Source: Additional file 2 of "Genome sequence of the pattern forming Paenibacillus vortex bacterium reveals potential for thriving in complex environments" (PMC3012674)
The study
The authors sequence the genome of P. vortex strain V453, a Gram-positive, spore-forming soil bacterium that forms patterned colonies, and compare its gene content with that of 500 other bacterial genomes. Movies of living colonies accompany the genome work.

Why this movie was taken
It is background on how the bacteria behave in a colony. It films one dense group of cells, which the authors call a vortex, at 500x magnification. It is a single view. No mutant, treatment, stain or fluorescent marker is described for this movie, so colours should not be read as reporters. The paper describes vortices on hard surfaces; the exact growth medium for this movie is not given. Playback is stated as twice real speed; no clock or scale bar is visible in the first and last frames. These two frames differ in framing and contrast, and the paper does not say whether the movie is one continuous shot or shows the same vortex throughout.

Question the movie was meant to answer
What do a single vortex and the bacteria in and around it do over time?

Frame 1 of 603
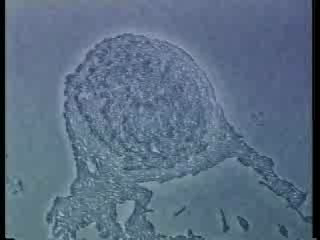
A vortex of *Paenibacillus vortex* is a crowd of motile rod-shaped bacteria that holds together as one body while its members circle a common centre. In other work on this species, flagella drive the cells across hard surfaces within a thin layer of fluid they secrete, and close packing makes neighbours align and move together. Whole vortices can also advance, leaving a trail of cells that feeds and extends a colony branch. The movie asks how the cells inside and around one vortex move, and whether the group keeps its shape and its exchange with its surroundings.

Here the vortex is already formed and densely populated. Its cells lie in curved, roughly concentric rows, especially near the flanks and base, an arrangement that fits circulation, though one frame cannot show rotation or its direction. The outer edge is smooth and rounded, probably because cells are confined by the edge of their fluid layer; the pale rim could also be an optical halo. At its base the vortex joins a broad, branching mass of cells, and on the other side it tapers into a narrow arm; either could be supplying cells or shedding them. A few rods and small clusters lie outside, while the ground beyond the rounded edge is almost empty, so most cells here are in the collective.

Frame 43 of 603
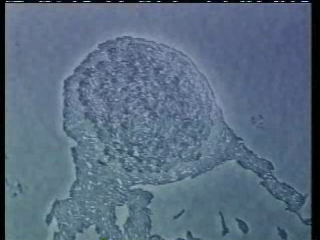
The vortex is circulating clockwise as viewed while its main body stays put. Rods can be followed as they travel round a common centre, at about 0.7 degrees per frame near the middle and 0.4 near the rim, so inner cells turn through larger angles than outer ones. The dome persists because cells go round inside it.

This flow reshapes the connection to the basal mass. On the underside, rods stream toward the flank and then up it. The cell-free gap between the body and a thin outer strand goes with them at roughly their speed, reaches the edge and opens through it, leaving a notch. Cells now fill its former place, so base and body join more broadly. A dark-edged gap low in the body drifts the same way.

The lower part of the neck, the narrow arm and the isolated rods barely move, so motion is concentrated in the circulating body rather than fed visibly from the base. Probably the scattered cells lack enough fluid or neighbours to swim; in other work this species moved collectively, and isolated cells were never fast (PMC2268691).

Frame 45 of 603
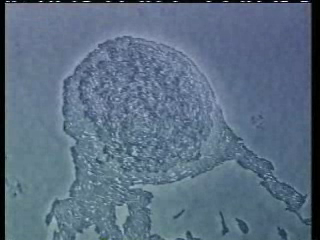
The vortex keeps turning clockwise over this very short interval while its outline holds. Its cells advance by roughly 1 to 1.5 degrees around the centre, about one rod width or less, whereas the dome, the flank notch, the hole in the basal mass and the narrow arm all stay put. Much of the change in the body's fine texture is therefore cells shifting along their circular paths, not random rearrangement.

Motion stops sharply at the neck. In its upper part, neighbouring rods lie in oblique, parallel files that curve from the underside of the body toward the notched flank, and they move in that direction with the circulating crowd. In its lower part and in the basal mass, rods keep their places, so a shear zone separates moving cells from nearly still ones. Alignment along the stream is common in crowded swimming rods. Individual rods stand out in the neck and outer margin, whereas the body is darker and coarser, so cells there are probably stacked in several layers.

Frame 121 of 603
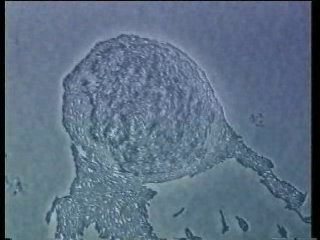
The vortex continues to circulate clockwise, carrying gaps and dense clumps round with its cells. A slit of bare ground beneath the body is pinched off where neck and underside meet, is carried along the stream toward the flank and then breaks up as rods fill it, much as the earlier flank gap was carried. A dark edge of the multilayered body and the sparse patch inside it also travel toward the flank and up it. Coarse clumps and individual rods turn at nearly the same rate, so these are groups of cells moving together rather than patterns that cells pass through.

Cells progressively close the hole in the basal mass and smooth over the flank notch, joining the base more continuously to the body. The basal cells barely stream, so local spreading is likelier than strong inflow there; net exchange is unproven. Along the flank, the dark multilayer edge retreats inward and leaves a broader band of individually visible rods, probably a thinner layer. The dome and narrow arm barely shift, so the vortex circulates without advancing.

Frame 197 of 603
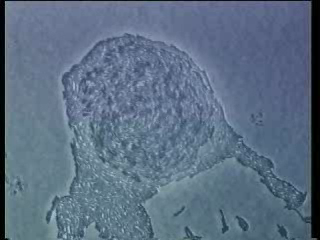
The vortex is redistributing its cells along the flank and neck while it stays anchored and keeps turning clockwise. Circulation eases slightly: rim cells move about a quarter more slowly than in the previous interval, inner cells less so. Along the upper flank, the dark multilayer edge breaks into clumps and spreads out almost to the rim, so the earlier retreat has reversed and the thin layer there is probably being overrun or thickened. The clumps are not fixed; they creep up past the shoulder with the rods around them, so they are probably thick groups of cells carried by the flow.

Just below, the rim pulls inward a little, turning the bulging flank into a shoulder above a shallow waist. Cells leaving this stretch upward with the flow could cause it, but local retraction of the fluid edge could do the same.

Late in the interval, cells fill the corner between the neck and the underside, widening the bridge to the basal mass. A thin layer of visible rods also broadens toward the narrow arm. The arm, lower neck and isolated rods stay put.

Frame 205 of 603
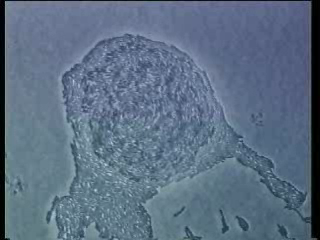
The vortex keeps its form while its cells go on circling clockwise; over so short an interval, the collective neither advances nor visibly gains or loses cells. Inner cells advance about 5 degrees around the centre and rim cells about half that, so the body shears as it turns. The dome, shoulder, waist and widened neck all stay put, because this motion runs along the boundary rather than across it.

Rods near the crown and the arm-side flank lie roughly along the rim, whereas the interior looks less ordered, as expected if the boundary helps align circulating cells. The dark clumps below the shoulder creep upward with the flow. Late in the interval, rod texture sharpens abruptly across the whole body; that is probably video compression refreshing, so it should not be read as clumps dispersing. The lower neck, narrow arm and outlying rods remain still, again confining visible activity to the circulating crowd.

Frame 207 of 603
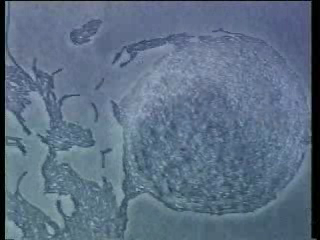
The movie cuts here to another vortex, or to the same one at another time, because the body, its connections and every outlying cell change within two frames. None of the difference can be read as growth, migration or cell exchange, and the earlier drifts do not carry over.

This vortex is rounder and more isolated, joined to neighbouring cells mainly by a slender neck at its lower flank. Rods along the lower rim lie end to end, parallel to the edge, as expected if cells circulate against a confining boundary; direction is not yet visible. The darker centre and lower body probably hold several cell layers, thinning toward the paler upper margin.

On the neck side, cells form a ragged network of rafts and strands with empty gaps, while the ground below the body is bare. That asymmetry would fit a vortex that moved away, leaving cells behind, but the network could equally be feeding it. A strand partly separated from the upper rim could likewise be shed or joining.

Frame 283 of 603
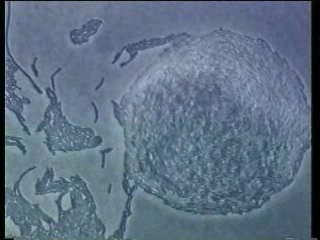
The vortex circulates clockwise in place while the network beside it thins and breaks into separate islands. Inside it, rods lie roughly parallel to the nearest edge, upright along the flanks and horizontal at the base, and they travel along these circular paths by roughly 0.3 degrees per frame near the rim and 0.5 nearer the centre. This vortex therefore turns in the same direction as the first one filmed.

Outside it, cells withdraw from the strands above and below the middle raft, severing both links, while the raft becomes wedge-shaped and its tip edges toward the vortex. Cells in the lower mass stream away from the vortex, about as fast as the vortex's own outer cells, and draw back from the neck, which persists as a narrow strand. They are therefore withdrawing toward the base rather than draining into the vortex. Withdrawal of this kind isolates rotating groups in other work on this species (PMC2268691).

A lone rod remains where the lower mass had a projection, then stays still. This shows how outlying cells become stranded; the other isolated rods and the forked end of the upper strand barely move.

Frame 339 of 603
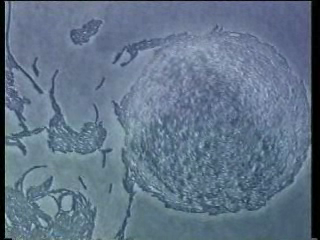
Cells in the network beside the vortex are regrouping into compact rafts rather than simply withdrawing. The middle raft gathers into a rounded body whose vortex-facing lobe swells upward until it meets a curved lone rod, which barely moves. Outlying cells can therefore be reached again by a spreading raft, probably as its fluid film rewets them. On its far side, a chain of rods now joins the raft to neighbouring cells, so the earlier fragmentation is partly reversible.

The lower mass rounds up and pulls back further, leaving another rod at its former edge while cells around its internal gaps rearrange into thin arches. Its cells are still moving away from the vortex. Cohesion within a shrinking film could explain both, with swimming supplying the movement.

The vortex stays anchored, its neck narrows, and its cells keep circling clockwise at an unchanged rate. The disturbance next door therefore does not visibly disrupt its circulation. Inside its neck-side lower rim, the dense layer recedes, leaving a thinner crescent of visible rods, while a few rods project from the crown and the base roughens.

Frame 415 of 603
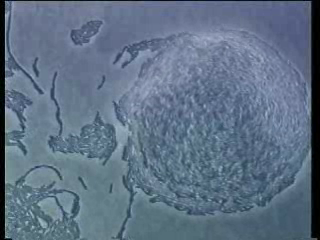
The middle raft is moving as a small collective, collecting stranded rods ahead and leaving cells behind. Its mass shifts into the vortex-facing lobe, which advances toward the vortex and envelops both the lower part of the curved rod and the small rod pair at its lower edge, leaving short points on its outline. This strengthens the idea that a spreading raft rewets and reaches outlying cells, though whether the rods swim again is not visible. Behind it, the far-side rod chain disappears and the upward strand thins to a single file, so the earlier reconnection was brief.

The lower mass keeps retreating, stranding thin arches of cells as its internal gaps open and merge. Cells probably move inward with the shrinking fluid, while those at the margins stay behind.

The vortex remains anchored and its texture keeps changing. Its thin crescent of visible rods now extends along much of the base, and separate rods show on the flank beneath the upper strand. Cells may be redistributing between layers there; the projecting crown rods are gone, probably drawn back in.

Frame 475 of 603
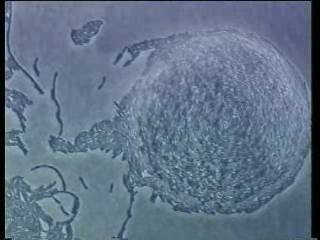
The middle raft joins the vortex, and its cells meet the clockwise stream along the flank. The raft's leading lobe does most of the closing, and cells inside it move toward the vortex, faster as contact nears, then tend upward where they meet the flank, the way the vortex's own rim cells are going. The lobe touches low on the flank first, and the sliver of bare ground above then fills until cells run continuously across. Swimming probably pushes the lobe forward, and once the fluid films meet, surface tension could speed the fusion. Fusion is notable because cell masses of this species on soft agar often turn away from one another (PMC2268691). The raft's small point of cells is absorbed, while its tail stays put and narrows to a waist, so the raft stretches rather than moving whole. Cells move toward the vortex, but whether they cross into it is unproven, and the vortex has not visibly grown.

Near the neck, the vortex's basal edge draws back, leaving rods projecting below. In the lower mass, a new lobe swells outward although its margins had been retreating, and the thin outer arch appears to slide along its own curve, freeing one end; some marginal chains can therefore still move.

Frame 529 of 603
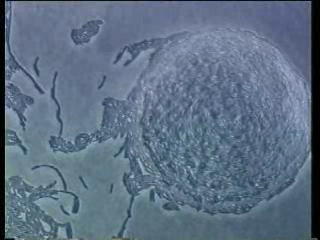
The raft's cells are gathering at the junction with the vortex, where the clockwise flow carries them along. Cells leave the raft's middle, which thins to a gapped chain while its far tip stays put. The lobe against the flank climbs and swells into a blunt shoulder, engulfing the short rods that had projected there. Its cells move upward in the same direction as the flank cells beside them but more slowly, so the vortex probably entrains them; film spreading could help. The crowd outside the flank also covers slightly less ground than before contact, which would fit some cells entering the vortex, though closer packing could do the same. Rods remain sticking out along its lower edge, probably left as the fluid withdraws.

Inside the joined flank, the dense layer's edge sharpens and retreats, leaving a pale band of probably thinner cover. Toward the neck, this band contains rods in parallel files beside a lengthening gap, so flank and neck probably share a path for cells. Cells also thicken the neck's top.

The basal edge retreats further, detaching a small cluster. In the lower mass, the closed arch breaks open, leaving a short strand and a lone rod: marginal links remain fragile.

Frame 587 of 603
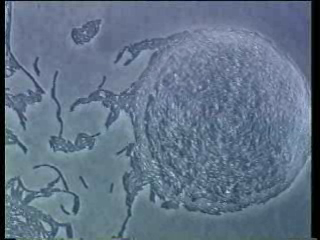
The merger is partly reversing: the raft stays joined to the vortex, but its lobe thins and sends cells outward again. The tail breaks off and gathers into a compact islet with one rod projecting. Meanwhile the lobe's upper corner pushes away from the vortex, lengthens into a curved arm and reaches a previously isolated rod. Cells feeding the bridge still move upward with the flank, and the arm runs outward at a speed like that of the rim cells, so some of the stream is probably diverted into it, with swimming rods extending the fluid film. The rest of the lobe draws out into a tapering lower prong and a narrower bridge. Some cells may have entered the vortex, because the crowd outside has shrunk slightly since contact, but the outward arm shows that the merger is not simple one-way absorption.

The vortex stays anchored and keeps turning clockwise, its rim slightly faster than earlier in this shot. The dense layer's sharp edge extends up the flank with that flow. Rods fill the gap near the neck, restoring a continuous crowd there. Farther out, another raft spreads to meet a strand tip, so links re-form as others break.

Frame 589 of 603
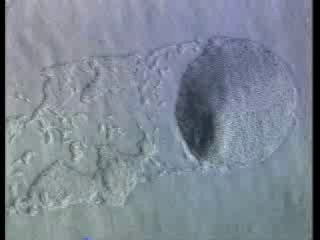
The movie cuts again, to a vortex seen with relief-like contrast, so the raft and its arm cannot be followed further, and nothing that differs between these frames is cell movement.

This vortex sits at the end of a broad trail of scattered strands, clusters and larger patches of cells, with bare ground ahead and on both sides. The trail is about as wide as the vortex, and thin lines continue from its margins to the crown and base, with a nearly empty strip between them behind the body. The vortex has probably advanced away from the trail, leaving cells inside a fluid envelope it laid down, as described for this species; movement is not yet visible. This favours the "moved away" reading of the previous vortex's one-sided network, without proving it.

The deep shading on the trail-side flank suggests a raised, multilayered mound with a steep rear. The fine stripes inside may be compression, so they cannot show cell alignment.

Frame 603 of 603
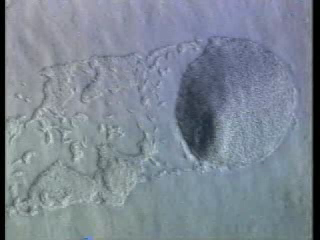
The vortex shows no motion at all in this very short closing interval: it neither advances nor changes shape, and the strands and clusters in its trail keep their positions and forms. Its granular texture, which suggests packed cells, stays in place too, with no turning about the centre. The rods of the earlier vortices would have moved by several degrees over as many frames, so this part is probably a held image, or a lower-magnification view too brief to show movement. It cannot tell us whether this vortex circulates, and the "moved away" reading remains an inference from the trail's layout. Progressive sharpening of the video accounts for the difference, so the extra strands and specks now visible in the trail are not newly arrived cells.

As the picture sharpens, the trail's upper margin resolves into a nearly continuous line that meets the crown, while beads of cells line the lower margin up to the base. This fits cells left along the edge of a fluid envelope as wide as the vortex.

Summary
A *Paenibacillus vortex* vortex is a crowd of rods that keeps its shape while its members circle a common centre. In other work, flagella drive such cells across agar they lubricate. The movie has no clock, so times are frame numbers, and it joins three shots that may show different vortices.

In frames 1–205, a vortex anchored to a nearly still basal mass turns clockwise as viewed. Its flow carries gaps and clumps up one flank (43, 121, 197), while a basal hole closes, a notch fills and the neck widens.

In frames 207–587, a rounder, anchored vortex also turns clockwise, beside a network of rafts. The network fragments as cells withdraw (by 283), and a middle raft regroups (339), collects stranded rods (415) and joins the vortex (475). Its lobe climbs the flank in the direction of the flow (529), then its tail breaks off and an arm reaches outward to an isolated rod (587).

In frames 589–603, a third, apparently mounded vortex sits at the end of a trail as wide as itself, with nothing moving; this is probably a held image. Swimming, cohesion and fluid-film changes probably drive the events in the first two shots.

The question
The movie answers most of it. In the first two shots, the vortex rotates persistently clockwise, without reversal (1–205, 207–587). Cells turn by about 0.5 to 0.7 degrees per frame near the centre and 0.3 to 0.4 near the rim, so the body shears as it turns. Neither shot lasts for a full turn: inner cells cover roughly 135 and 180 degrees. The rim of the first slows by about a quarter (121–197); the second stays nearly steady. Other vortices of this species turn either way, though most share one handedness (PMC2268691), so two clockwise cases, possibly of one vortex, say little about preference.

Outside, most isolated rods, the arm and the lower neck of the first vortex stay still. Surrounding groups break up, collect strays, merge and partly pull away (283–587). Raft cells move toward the vortex and then along its flank, but net transfer into or out of it is unproven. Advance was never seen; the trail (589–603) only implies it. The cuts prevent linking the three shots into one history.

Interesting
First, outlying rods stay still until a spreading raft reaches them (339, 415, 587). Local fluid, or neighbours, may gate motility; elsewhere this species moved collectively and isolated cells were never fast (PMC2268691). I am sure of the contact, but not that the rods swim again. Adding fluid without cells, then tracking labelled rods and flagella, would separate the two causes.

Second, the raft's merger partly reverses (475–587). Lobe cells move with the rim flow, and an arm then leaves at about rim speed, so the rotating edge may entrain neighbours and also shed them. The movements are measured; the exchange is a guess. The crowd outside loses about a tenth of its area after contact, which packing could also explain. Mixing two fluorescent strains, one in the raft and one in the vortex, would measure traffic each way.

Third, dense clumps turn at nearly the same rate as the rods (1–587), so cells stay grouped as they circle. A sharp edge between the dense body and a thin peripheral band also moves while the outer rim changes less (121, 197, 529). It could separate stacked layers from a monolayer. I am moderately sure, because contrast alone does not give thickness. Confocal or height imaging with cell tracking would show whether cells cross it.

